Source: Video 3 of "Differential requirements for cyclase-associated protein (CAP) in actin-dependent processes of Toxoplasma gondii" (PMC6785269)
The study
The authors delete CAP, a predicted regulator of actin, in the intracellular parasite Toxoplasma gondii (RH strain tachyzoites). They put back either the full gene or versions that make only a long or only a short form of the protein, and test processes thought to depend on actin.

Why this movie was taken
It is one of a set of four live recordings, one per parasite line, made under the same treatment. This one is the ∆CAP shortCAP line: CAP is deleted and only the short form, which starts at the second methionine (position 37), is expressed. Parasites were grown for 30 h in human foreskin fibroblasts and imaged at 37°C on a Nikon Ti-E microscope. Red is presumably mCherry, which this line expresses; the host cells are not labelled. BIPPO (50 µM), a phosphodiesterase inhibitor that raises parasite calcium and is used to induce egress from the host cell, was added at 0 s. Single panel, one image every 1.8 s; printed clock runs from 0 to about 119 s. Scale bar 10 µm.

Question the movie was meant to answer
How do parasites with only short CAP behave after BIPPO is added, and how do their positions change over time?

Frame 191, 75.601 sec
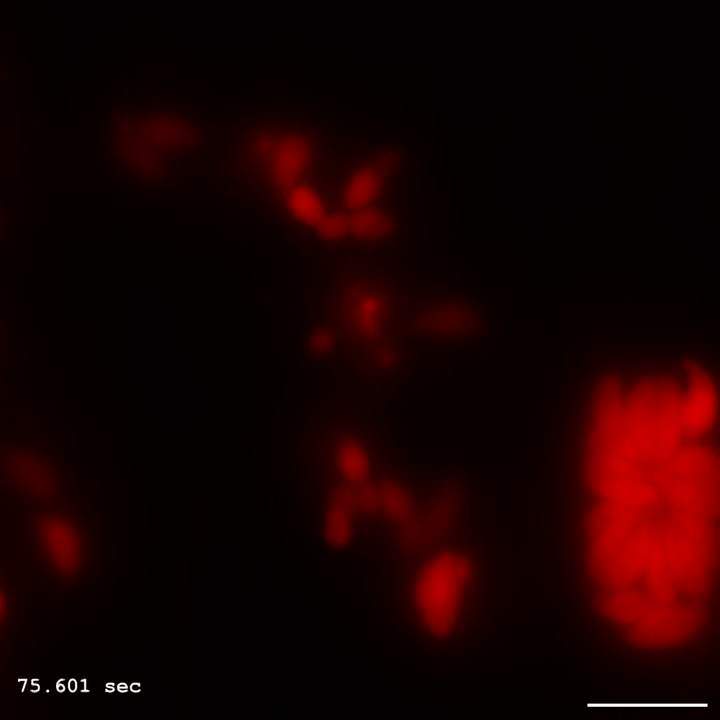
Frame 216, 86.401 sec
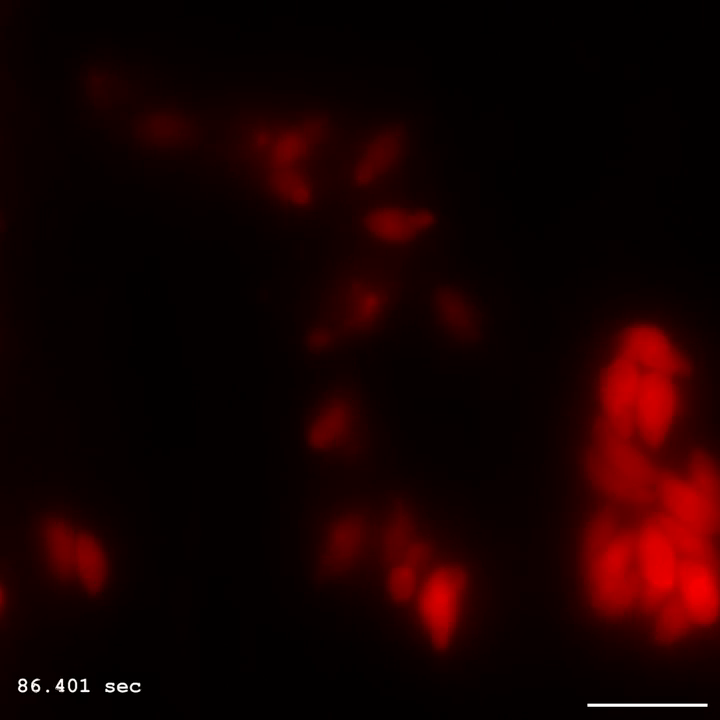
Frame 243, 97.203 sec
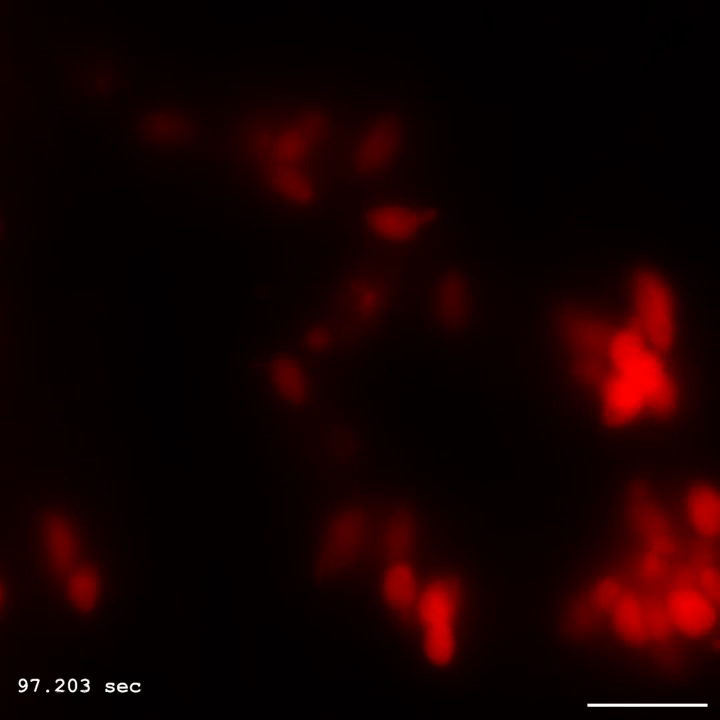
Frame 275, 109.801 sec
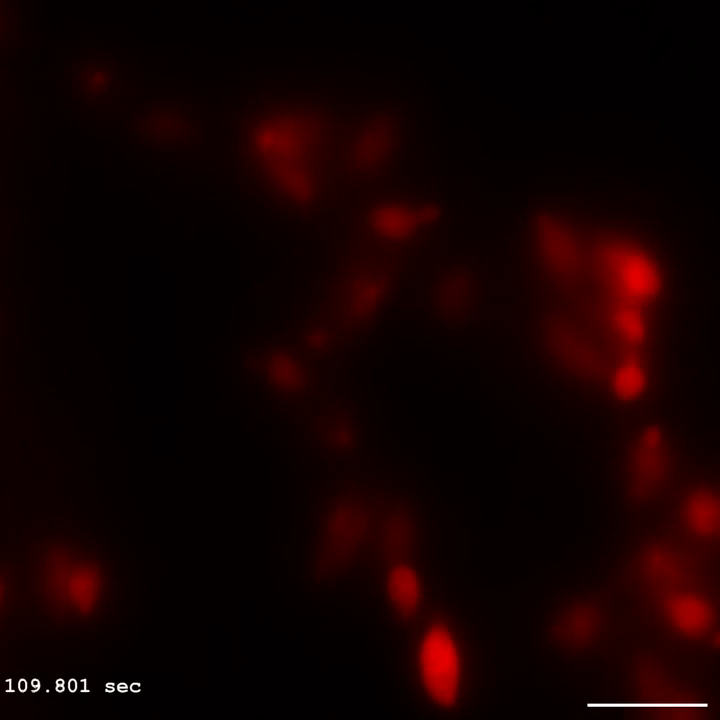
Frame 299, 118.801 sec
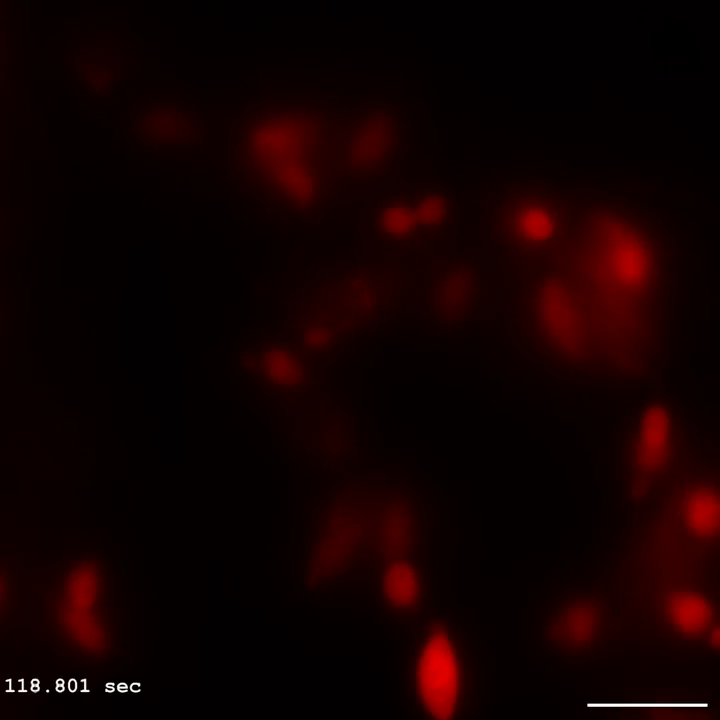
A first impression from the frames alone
Knob-first transit: a small sharp front lobe grows while the blurred rear body shrinks. Seen: by about 109.8 s a blurred parasite carries a small, compact, brighter knob at its leading tip. At 111.6 and 115.2 s the knob enlarges and lengthens while the dim rear dwindles. By 118.8 s most of the signal is in a sharp front lobe with a small tail. The notes recorded only its advance of a few micrometres. Known: tachyzoites narrow at the moving junction during invasion, which takes tens of seconds. Inference: the cell may be passing through a fixed ring, either entering a new host cell or leaving the old one, and changing depth as it goes. Tilting into the focal plane is the main alternative. If it is invasion, short CAP would support it within about half a minute of the vacuole breaking open.

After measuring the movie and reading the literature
Escaping parasite may squeeze through a narrow gap
After drug-triggered escape, one Toxoplasma parasite grows a sharp front knob ahead of a fixed spot, as if squeezing through a gap, but it shows no true waist itself; three other cells do, one of them lacking CAP, and hourglass-shaped escaping parasites were already described.

Escaping Toxoplasma tachyzoites must move a body about 2 um wide through membranes and host cytoskeleton. The first reader saw one short-CAP parasite whose tip became a sharp, growing knob while a blurred rear shrank, and proposed passage through a fixed ring, perhaps invasion.

The decisive tests cannot be run: there is no depth information, membrane label or junction marker. The one available test, transfer of signal from rear to front, did not support clean passage. Front signal doubled, but the rear body stayed flat, only the tail faded, and the total rose by a third.

The knob itself is real. Across about nine distinct images it appears and lengthens. Over the last five images the tip advances 1.2 um while the step from narrow front to broad rear stays within 0.25 um. The target nevertheless has no two-sided waist. A fixed boundary is not proof either: a simulated rod bending into focus, without constriction, gives one too. The abruptness of the step argues for a real change of shape, though the simulation's blur was guessed.

Other cells supply the better evidence. Of five profiled, three have a measured waist: two in this movie and one in the line lacking CAP. The target has only a step, and a long-CAP look-alike is inconclusive. These waists are not perfectly fixed: two drift rearward by 0.7-1 um. Two further bright-tip cells merely came into focus, and no clean case was found in three regions of the full-CAP movie. Cells were chosen by eye, so no rate or comparison between lines follows. The shape is at least not confined to short-CAP parasites.

I favour squeezing during exit for the target at about even odds, with focus alone a serious rival. Invasion is possible but nothing here points to it over exit.

The source paper measures invasion and egress in bulk, both restored by short CAP, and comments only on movement after egress. The nearest paper opened is a review stating that egressing tachyzoites take an hourglass shape when crossing the vacuole and host membranes. The behaviour is therefore known. What remains is one CAP-less cell showing the same shape; whether CAP affects its speed needs many cells, z-stacks, membrane labels and RON4.

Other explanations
1) Focus only: an unconstricted cell bending or gliding up into the focal plane. About 38% for the target. For: no true waist; total signal up 34%; lateral edge slope 0.08-0.11 in front versus 0.05-0.06 behind; a crude simulated rod rounding a kink into focus also gives a lab-fixed boundary, so the first reader's fixed-neck test is not decisive; two neighbours simply focus. Against: simulated width rises gradually over tens of px, while the observed step is abrupt (25 to 33 px within one 6-px sample in frames 287-291). Blur parameters were guessed. It does not readily explain the two-sided waists of the other cells.

2) Invasion through a moving junction. About 10%. For: body constriction marks entry. Against: no host or junction marker; the cell sits beside the remains of its own vacuole. Untestable here.

3) Two overlapping parasites, one sharp and one blurred. About 2%. Against: shared axis, and growth from the tip of a single blurred cell.

Repeated frames are real but do not create a change seen across unique images.

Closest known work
PMC6161258 (opened, passages), nearest: review stating that egressing tachyzoites take an hourglass shape when crossing the PV membrane and host plasma membrane, and stretch or constrict in host cytosol. Same: shape and setting. Differs: CAP lines and a BIPPO time course. Left as new: at most one dCAP cell showing the shape.
PMC5101828 (opened): entry timed by visible body constriction; extreme constriction in dMyoA. Differs: invasion, labelled host membrane.
PMC6893294 (opened): constriction and F-actin ring during invasion. Differs: invasion.
PMC4711953 (opened) and PMC6372287 (opened): motors and actin nucleator needed for entry and exit; no exit constriction in the passages returned. PMC2563030 (opened): no match for constriction terms.

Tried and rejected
A check used too high a threshold (51 of 67 unique images) and mis-timed the cells; replaced by a check. Steepest-fall positions in a check were unstable, so I used the width step. Intensity transfer failed as support. Leading-clump cell, frames 279-300: comes into focus and ends round, no fixed neck. Top-left cell, frames 191-200: same. LongCAP profile contaminated by background. Three Video 1 regions: no clean transit. My first draft said cell 3's tip moved 7 um past a waist; withdrawn, since later minima travel with the cell.

